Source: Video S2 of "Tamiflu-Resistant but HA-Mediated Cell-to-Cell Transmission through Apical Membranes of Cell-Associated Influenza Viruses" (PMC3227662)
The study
The authors ask how influenza virus passes between cultured MDCK cells (a dog kidney epithelial line), using drugs, antibodies and a recombinant A/WSN/33 virus in which the neuraminidase (NA) coding region is replaced by EGFP.

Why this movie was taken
A confluent MDCK monolayer was infected with the NA-deficient virus at very low dose (MOI 0.0001) without trypsin, the protease used to cleave the viral hemagglutinin (HA) into its mature form. A companion movie was made with trypsin. Green fluorescence is EGFP made from the viral genome and marks cells expressing viral genes; the frame labels indicate phase contrast (Ph) overlaid with a fluorescence channel (Fl2), 20x objective. Single panel. After 24 hours of infection a field with a GFP-positive cell was chosen and imaged hourly to 48 hours post infection (25 rounds) at 37°C. The printed clock counts from the start of imaging; the first usable frame reads 1 h, the last 24 h. The file has more frames than time points. The bar in the frames is labelled 10 µm, although the caption says 50 µm.

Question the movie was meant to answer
What happens over time to the GFP-positive cell and its neighbours when trypsin is absent?

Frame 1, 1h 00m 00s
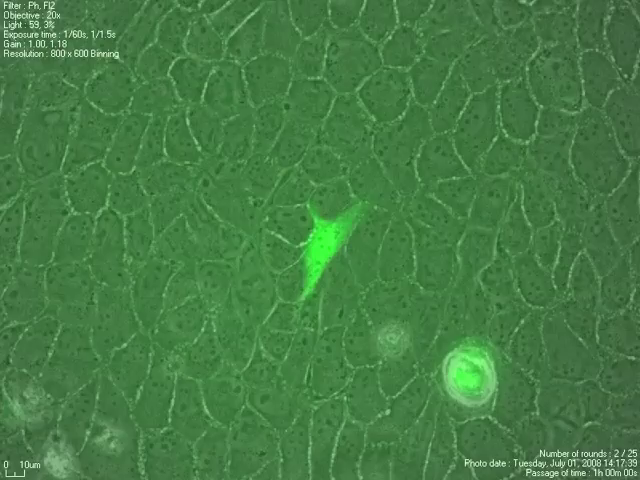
MDCK cells form a polarized epithelial sheet, sealed to one another by junctions and carrying the sialic acids that influenza HA binds. After endocytosis, acid triggers HA to fuse viral and endosomal membranes, but only if a protease has first cleaved the HA0 precursor. Viral polymerase then transcribes the genome in the nucleus, so EGFP, encoded in place of NA, reports viral gene expression rather than merely bound virus. Without NA, budded virions are expected to stay tethered to sialic acid. In other work, WSN's NA also recruits plasminogen to cleave HA, so this mutant without trypsin should lack both efficient release and its usual route to cleavage. The experiment asks whether infection can still reach neighbours.

At about 25 h post infection, the monolayer is confluent and intact, with continuous cell borders. One angular cell within the sheet expresses EGFP strongly out into its tapered ends, so viral expression is well established, yet its immediate neighbours show no clear signal. A second EGFP-positive cell is rounded and phase-bright, apparently above the focal plane; it is probably detaching or dying, though mitotic rounding is possible. Fainter out-of-focus round bodies nearby are probably shed cells. One frame cannot say whether either infected cell has transmitted virus.

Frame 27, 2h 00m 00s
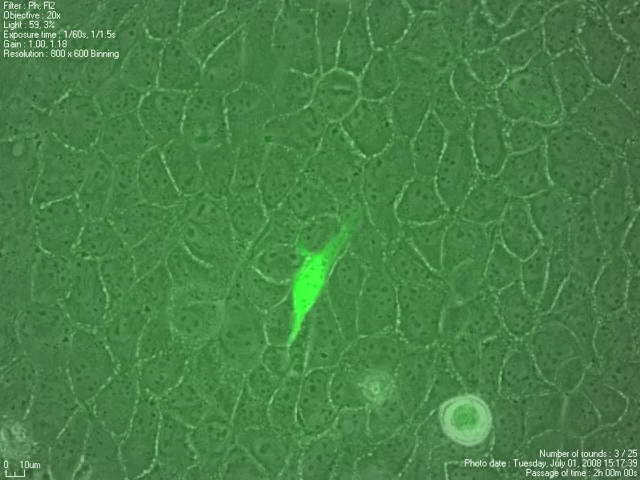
The rounded EGFP-positive cell loses about two-thirds of its detectable EGFP over this hour but stays round and phase-bright. The infected cell within the sheet does not dim, so this is not a general loss of signal. Cytosolic EGFP could leak out this fast if the plasma membrane became permeable, but a cell perched above the focal plane would also dim if it turned or changed height, and its phase halo has changed too. Death is therefore possible but not shown, and one hour cannot decide between these readings.

The infected cell in the monolayer still makes or retains abundant EGFP. Its body has narrowed and its side projection has thinned, perhaps through its own contraction or squeezing by neighbours. Those neighbours remain EGFP-negative with intact borders, so no spread is visible, though recent entry would not show until EGFP accumulates.

Elsewhere, an unlabelled cell has rounded up within the sheet, with a dark bar across it that looks like a metaphase plate, suggesting that uninfected cells are still cycling.

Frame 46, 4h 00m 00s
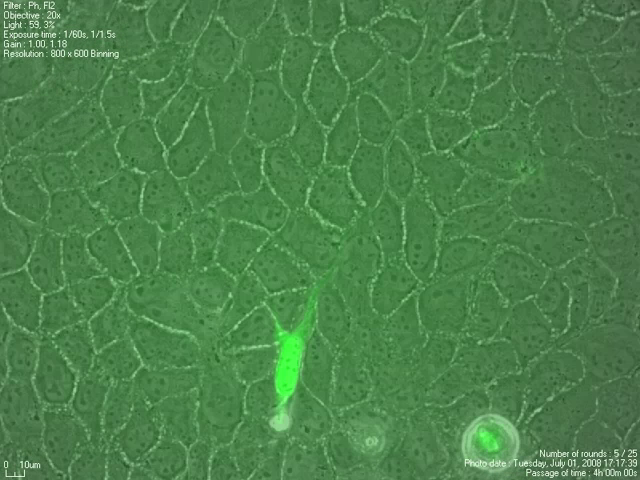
The EGFP-positive cell in the sheet is probably contracting or being squeezed thinner by its neighbours. Its body has become a narrow, straight-sided block, and the long process behind it has thinned and dimmed. It remains strongly EGFP-positive, so gross membrane rupture is unlikely. A pale, phase-bright round body newly apparent at its leading tip may be a bleb, an early sign of injury, though an overlying fragment would look similar.

The rounded infected cell has recovered part of its EGFP signal, now concentrated in a bright, off-centre patch. A cell that had leaked its EGFP through a ruptured membrane should not regain it within two hours, so a change of height or rotation above the sheet explains the dimming at 2 h better. It remains round and raised, and whether it is dying is still open.

The adjoining cells still show no EGFP. Weak signal several cells away, faintly present at 2 h, could mark independent infection or residue, so it does not demonstrate spread.

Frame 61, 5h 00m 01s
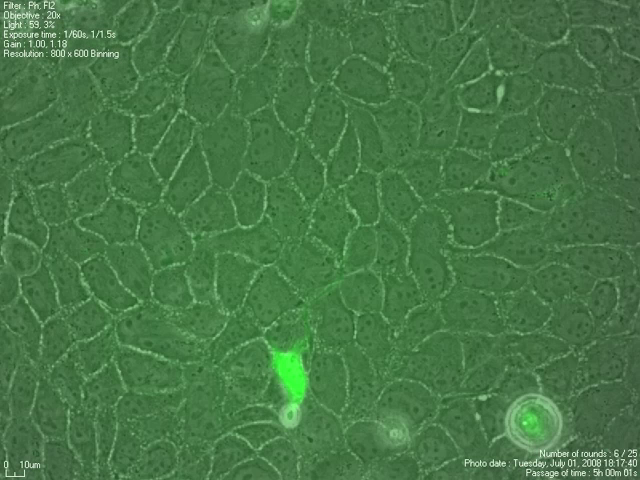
The EGFP-positive cell is retracting, probably as an early step toward leaving the monolayer. Its body has shortened from a straight-sided block into a compact wedge, while its long rear process has dwindled to faint, kinked strands. Actomyosin contraction, weakened adhesion or pressure from neighbours could each do this. Cells on opposite sides have shifted toward it, consistent with crowding or with the sheet closing in. In other epithelia, neighbours squeeze out dying cells in this way, but this cell is still in place.

It keeps strong EGFP, so its membrane has not grossly failed. The round body at its tip persists and now looks ring-like, but could still be either a bleb or an attached fragment.

The rounded infected cell also retains central EGFP, further weakening the leakage idea. A round, weakly EGFP-positive body at the field's edge has probably drifted or moved into view, so it is not evidence of local transmission. Adjoining cells remain EGFP-negative, with no detectable spread.

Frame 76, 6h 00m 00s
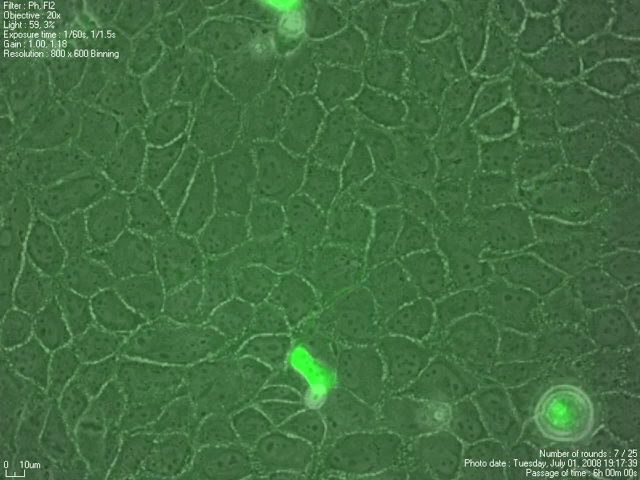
The infected cell is continuing to detach from its old footprint in the sheet. Its wedge has become a short, tilted rod with a rounded rear end, and only faint strands remain behind it, running between cells where its process lay. Its blurred lower flank suggests part of it is lifting above the monolayer, though that is not resolved. Neighbours on both sides have again moved toward it while staying joined, which fits closure around a shrinking cell, driven by its own contraction, their pushing, or both. EGFP is still retained. The round body has travelled with the tip, which favours a bleb or firmly attached fragment over passing debris.

A strongly EGFP-positive cell has entered at the field's edge as the sheet moved inward, so its appearance does not show new infection. The weak body noted there earlier may be associated with this cell. Adjoining cells remain EGFP-negative, and the faint distant signal has not strengthened, so spread is still undetected.

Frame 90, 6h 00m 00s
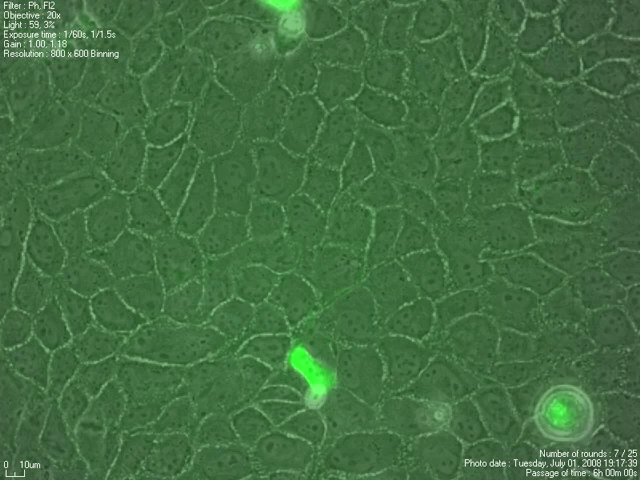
The cells have had no time to change: this is the same 6 h exposure shown again, with the same clock and round number, so it says nothing about whether the infected cell has paused or whether spread has stalled. The infected cell is still the same short, EGFP-rich rod with the round body at its tip, its neighbours remain EGFP-negative, and the faint strands still run along cell borders where its process lay. Those strands are probably retraction remnants of the infected cell, since they follow its old footprint, and should not be counted as newly infected cells. The next hourly exposure is needed to show whether the cell leaves the sheet.

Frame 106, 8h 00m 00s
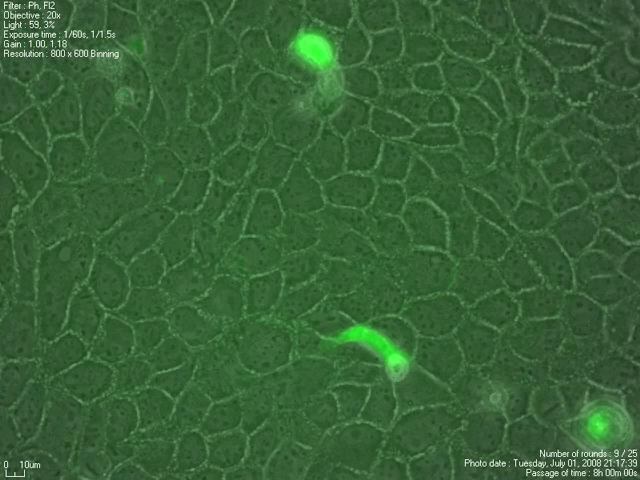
The infected cell is still adherent and changing shape. It stayed a short, thick rod at 7 h, then by 8 h stretched into a curved body with a tapered tail wedged between neighbours. This weakens my reading of steady detachment: the shortening was at least partly reversible, so active remodelling or deformation by the moving sheet now fits as well as early extrusion. Its strong EGFP argues against gross membrane rupture. EGFP now overlaps the round body at its tip, which favours a bleb, although overlying glare could do the same.

The sheet is flowing collectively, bringing the upper EGFP-positive cell fully into view and closer to this one; cells between them look more crowded. Infected cells can thus come together without transmission.

Neighbours remain without convincing cell-filling EGFP. Faint strands persist along their borders, probably remnants of the old process. Small, weak spots elsewhere could be fragments or early expression, so they do not establish spread.

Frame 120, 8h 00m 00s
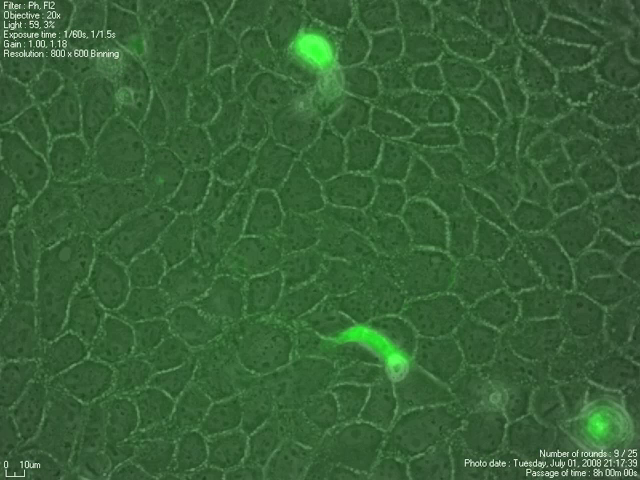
The cells have had no time to change: this is the same 8 h exposure, with the same clock and round number, so the infected cell's curved shape and unchanged EGFP do not show that it has stabilised.

The exposure, about 32 h post infection, does help set how much the negative neighbours mean. In the companion movie, where trypsin was added to the same NA-deficient virus, cells touching the infected cell were clearly EGFP-positive by the 5 h clock time and several were by 8 h. Here none has a convincing cell-wide signal, which argues against early, efficient transmission, although cells entered more recently could still be dark. A faint EGFP line along a border beyond the infected cell is continuous, hour by hour, with the long process that cell withdrew from 4 h onward, and the sheet has carried it along. It is therefore most likely the far end of the infected cell's own process, rather than infection of the cells it borders.

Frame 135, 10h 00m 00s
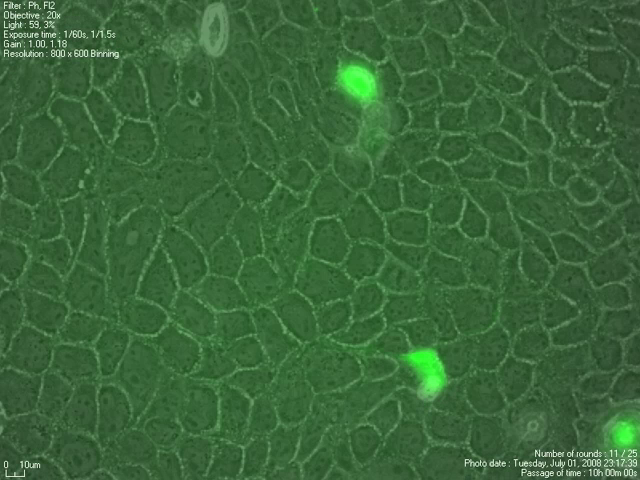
The infected cell is contracting again. At 9 h its body had thickened into a crescent with the tail still extended, but by 10 h the tail had mostly withdrawn, leaving a short, angular block. Repeated elongation and shortening fits active actomyosin remodelling or deformation by the moving sheet better than one-way extrusion. EGFP remains strong and now merges with much of the round tip body, which has stayed attached for hours, further favouring a bleb.

The sheet carries both embedded infected cells the same way with little change in their spacing, so flow is no longer bringing them together. The rounded infected cell near the field's edge advances more slowly, but the epithelium there is slower too, so this does not show that it is loose. Weakly EGFP-positive, wrinkled material beside the upper infected cell travels with it without brightening, so it is probably an attached dying cell or fragment. A new EGFP-negative, phase-bright body enters with the sheet at 10 h.

At about 34 h post infection, adjoining cells still lack cell-filling EGFP. Distant weak spots have not grown into positive cells, which favours fragments over early expression and strengthens the case against efficient spread.

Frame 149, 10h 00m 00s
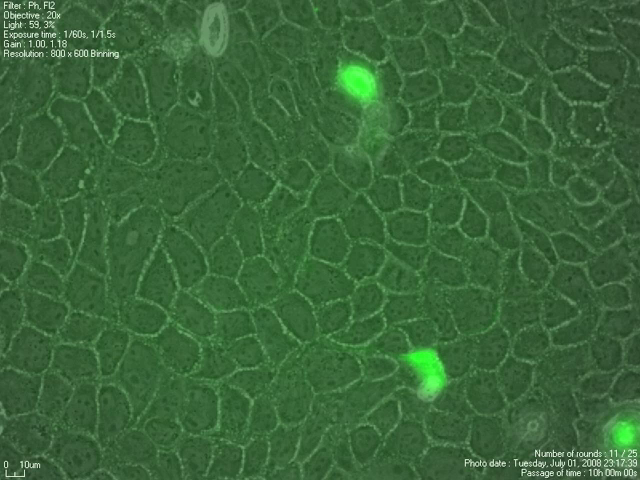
The cells have had no time to change: this is the same 10 h exposure, with the same clock and round number, so the infected cell's unchanged angular shape and EGFP say nothing about whether its contraction has paused.

The exposure does bear on why spread is missing. The infected cell remains embedded in a continuous sheet, with neighbours closely apposed and no gap or cleared zone around it, so the absence of EGFP next door is unlikely to reflect a lack of susceptible cells within reach. A block in virus release, HA cleavage or both would fit better, but this movie alone cannot separate them. A faint EGFP strand still runs from the cell's pointed corner along the border between its neighbours. That continuity supports reading the strand as what is left of its own withdrawn process, rather than as expression in an adjoining cell.

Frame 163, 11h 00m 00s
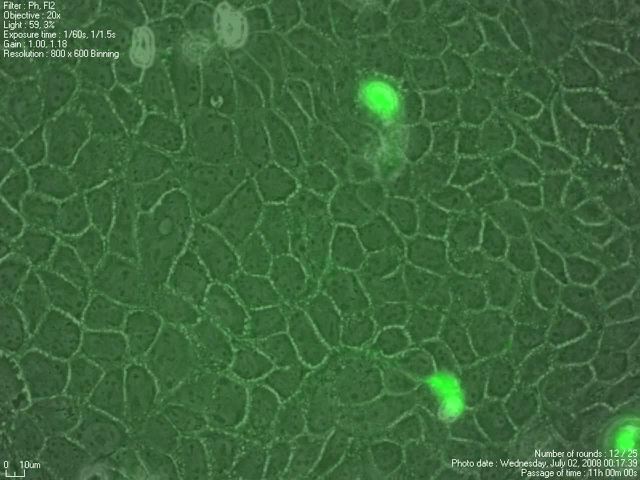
The embedded infected cell holds its contracted shape while the sheet carries it along, so this hour brings little further retraction. Its body has changed from a plain block to a slightly waisted form, and EGFP is now strongest over the end that bears the round tip body. Cytoplasm shifting into a bleb would explain this, but cell thickness or overlap could too. A faint strand still trails from its pointed corner along a cell border.

The upper infected cell has become more oval with a beaded rim, possibly rounding and blebbing, though it is too blurred to call death. Two EGFP-negative, phase-bright bodies now lie over the sheet away from both bright cells, so shed or rounding cells are not confined to infected ones. The original rounded infected cell is being cut off by the field's edge, so its attachment can no longer be judged.

The faint EGFP spot on a border a few cells away moves with the sheet, so it is attached rather than floating. It remains confined and has not filled a cell, which favours residue of the infected cell's old process. At about 35 h post infection, adjoining cells remain EGFP-negative despite hours of close contact, further weighing against efficient spread.

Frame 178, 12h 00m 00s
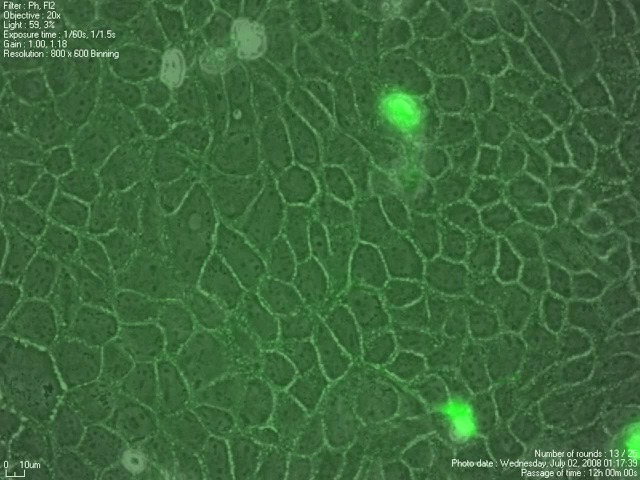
The embedded infected cell contracts again while the sheet carries it along. Its waisted body has pulled into a compact wedge, and the rounded tip body is now harder to distinguish beneath the EGFP. Cytoplasm merging with a bleb could explain this, although glare or overlap would look the same. From its pointed corner a faint strand still runs along a border between neighbours, consistent with a tethered remnant of its former process.

The sheet deforms as it flows: cells in the middle move mostly sideways, while those around the embedded cell also move down the field. Cell borders stay continuous, so the epithelium absorbs this movement without opening a gap. The upper infected cell remains oval and EGFP-rich, with its wrinkled material still attached, so the blebbing suspected at 11 h has not visibly led to rupture.

At about 36 h post infection, neighbours still lack cell-filling EGFP. Infected cells therefore persist for hours among closely packed cells without detectable spread.

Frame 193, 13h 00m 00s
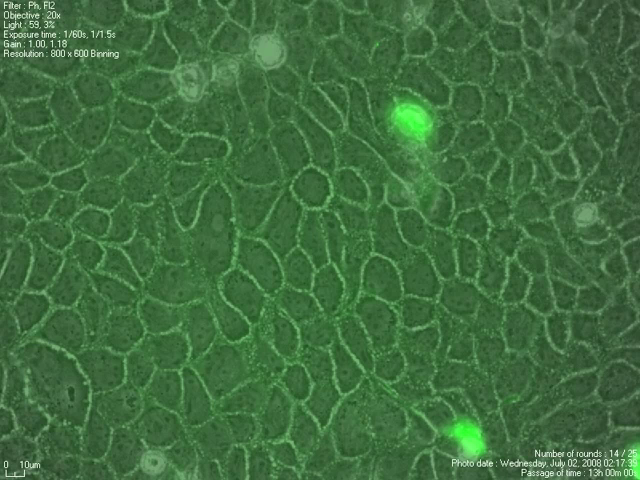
The infected cells remain alive enough to hold EGFP at about 37 h post infection, and the sheet carries them along without spread becoming visible. The embedded cell changes little beyond becoming slightly shorter and blunter, so most of its contraction came earlier. Its round tip body is no longer distinct, which could mean a bleb was drawn back in, but EGFP glare could hide it. The upper infected cell keeps its oval form and pale rim and still tows its weakly EGFP-positive material, with no sign of rupture.

The small EGFP streak on a border near the embedded cell has travelled with the sheet without filling a cell, again favouring residue. Adjoining cells remain EGFP-negative.

Elsewhere, an EGFP-negative, phase-bright round body has appeared over the sheet. It may be a cell rounding for division or being shed, or a fragment that drifted in. Without EGFP, it gives no evidence of virus-induced death. The infected cell at the field's edge is moving out of view, so its loss is not clearance.

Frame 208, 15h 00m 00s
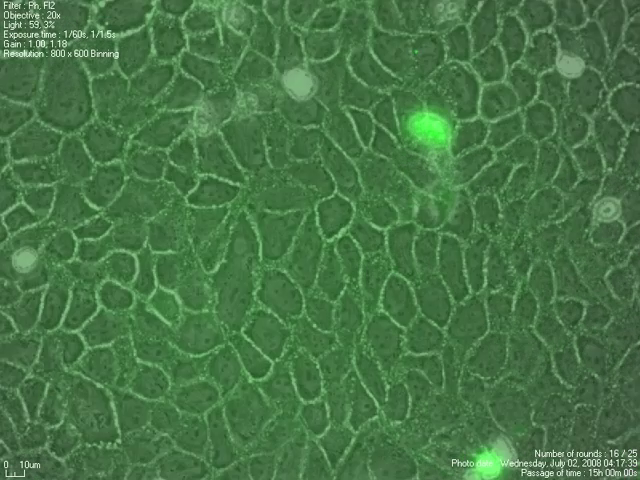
The embedded infected cell is still changing shape and may now be rounding up. Between 13 and 14 h its wedge flattened into an elongated body, then by 15 h the part still in view had become compact with a rounded outline, EGFP retained, though the field's edge cuts it. A pale, phase-bright body reappears at 14 h and sits clearly against its outer side at 15 h. My earlier idea that the bleb had been drawn back in is therefore probably wrong, as EGFP glare more likely hid it. A bleb, an attached fragment or a partly lifted neighbour all remain possible.

The epithelium keeps flowing, and cells near the centre change shape and contacts without opening gaps. It is also starting to shear: most of the sheet still moves down the field, but beyond the upper infected cell it turns upward. The EGFP-negative round bodies move with the cells beneath them on both sides of this divide, including one new at 14 h, so they are probably attached rather than drifting.

The upper infected cell stays oval and bright. At about 39 h post infection, visible neighbours still lack cell-filling EGFP, so no spread is detectable. The embedded cell is nearing the field's edge, where some neighbours can no longer be checked.

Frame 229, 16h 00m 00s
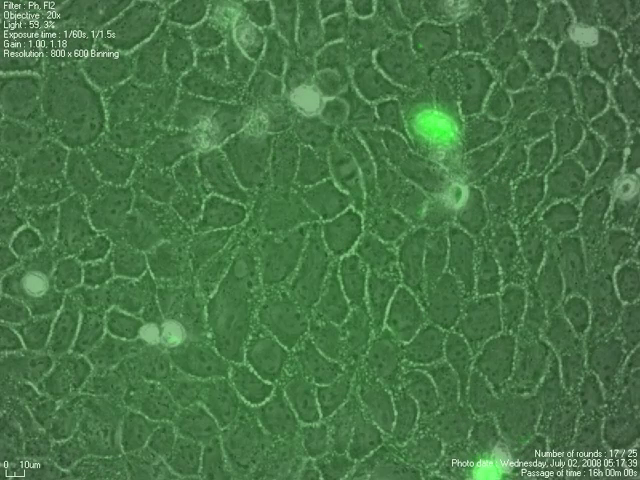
The sheet is probably expelling some cells while others divide. Beside the upper infected cell, the far end of the weakly EGFP-positive wrinkled material has been replaced by a bright-rimmed ring, and surrounding cells taper toward it, as around an extruding cell. The nearer part of that material is unchanged, so probably only one dying cell within it is condensing.

Far from both bright infected cells, a pair of phase-bright bodies now occupies the place where flow should have carried a small, compact cell that looked slightly brighter than its neighbours at 15 h. One body holds a weak EGFP patch. A cell border is drawn into a thin line toward the pair, favouring local extrusion over drift, though division or arrival from above remains possible. A weakly infected cell could explain the patch, but its distance argues against cell-to-cell spread.

Uninfected cells are also proliferating. A spindle-shaped, EGFP-negative cell mid-field has two parallel dark bars with a clear zone between them, as in anaphase, and two equal, smooth, rounded cells beside an EGFP-negative body look more like new daughters than blebs. The two bright infected cells retain EGFP at about 40 h post infection, and their visible neighbours still show no convincing new expression.

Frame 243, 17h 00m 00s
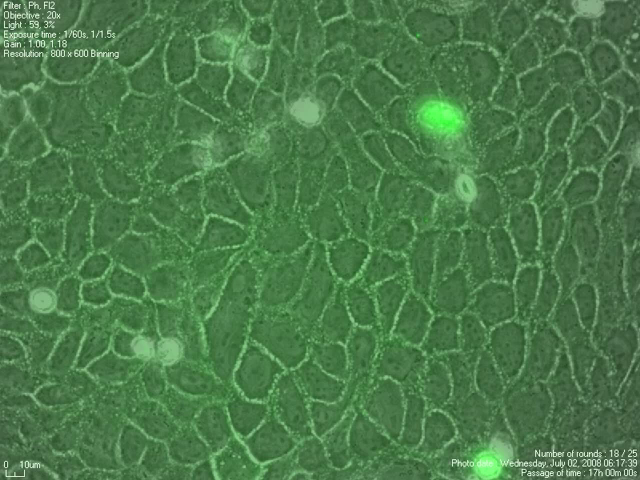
The embedded infected cell has rounded up, as suspected at 15 h. More of it is back in view as an EGFP-filled sphere with a soft halo and the pale body still attached, which suggests it is partly lifted and weakly anchored. Retained EGFP argues against lysis, so early extrusion or a rounding form of cell death fits best.

The epithelium continues to shear, one side moving down the field and the other up, carrying both infected cells with the latter. The dying cell beside the upper one has narrowed to a slit-centred oval but remains unshed.

The distant phase-bright pair has separated slightly and its EGFP patch has disappeared, so my case for a weakly infected cell there is weaker; rotation or leakage could also explain it. The two rounded cells beside the EGFP-negative body are no longer raised, and flat cells lie in their place, as expected if they were daughters settling back into the sheet. The cell in apparent anaphase at 16 h has likewise lost its bars.

At about 41 h post infection, visible neighbours of both infected cells still lack cell-filling EGFP, so no spread is detectable.

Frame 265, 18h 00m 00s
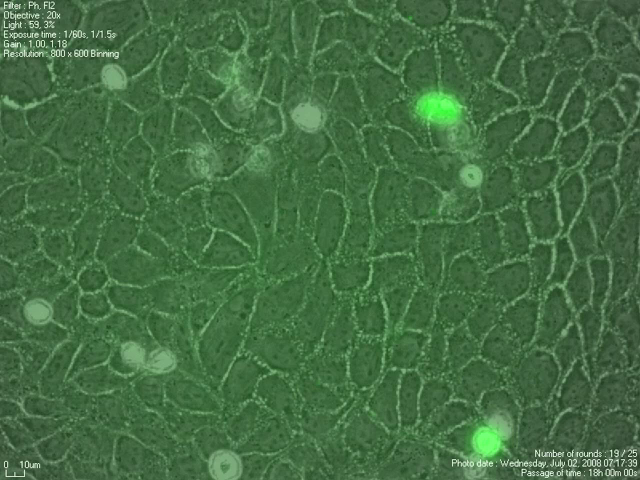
The embedded infected cell is probably completing its rounding and lifting off the sheet. Now wholly in view, it is a compact EGFP-filled sphere with its pale body still attached, and continuous borders run up to it without an obvious gap. Retained EGFP again argues against lysis, though height is unresolved. The upper infected cell is flatter, with lines resembling cell borders crossing its signal, so it too may now overlie the sheet.

The dying cell beside it has contracted from a slit-centred oval to a small round ring, consistent with continued extrusion. Two EGFP-negative round bodies are newly visible elsewhere. One lies where a border is drawn into a thin line, favouring a cell rounding in place, but drift, shedding or division remains possible, and neither shows viral expression.

With more of the embedded cell's surroundings visible at about 42 h post infection, its neighbours lack cell-filling EGFP. A faint patch at a distant border was dimly present before, so spread remains undetected.

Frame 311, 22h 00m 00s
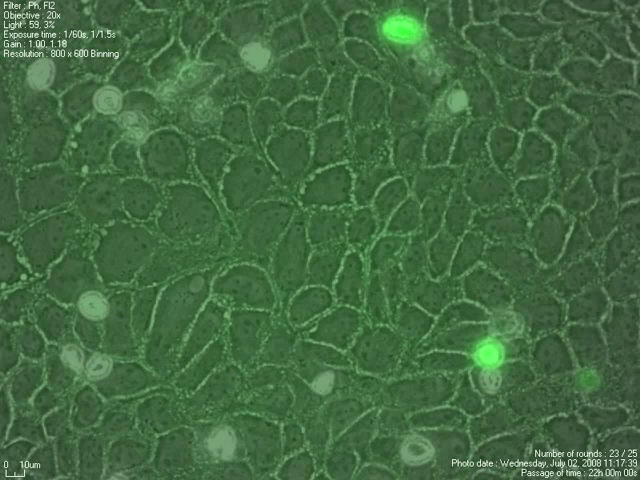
The infected cell that began embedded in the sheet is rounded but not shed, and it still holds EGFP at about 46 h post infection. Elongated neighbours now taper toward it, as around an extruding cell, and pale bodies stay beside it as the sheet moves. Slow extrusion therefore fits better than lysis or quick release.

The uninfected epithelium keeps renewing and shedding. Near the upper infected cell, an EGFP-negative cell rounded up at 19 h with paired dark bars resembling separating chromosomes; small flat cells occupied that region by 20 h, so division probably finished. A second EGFP-negative cell, far from both bright ones, was round at 19 h with a single bar like a metaphase plate, and was no longer rounded by 20 h. Elsewhere, an EGFP-negative body looked knobbly at 21 h and smoothly round at 22 h, suggesting blebbing, so cell loss is not confined to EGFP-positive cells.

A weakly EGFP-positive patch first seen at 20 h entered with the upward-moving sheet and has not brightened. Lying a few cells from the rounded cell, it could be weak infection or residue, but its origin was out of view. Visible adjoining cells remain EGFP-negative, so spread is still undetected.

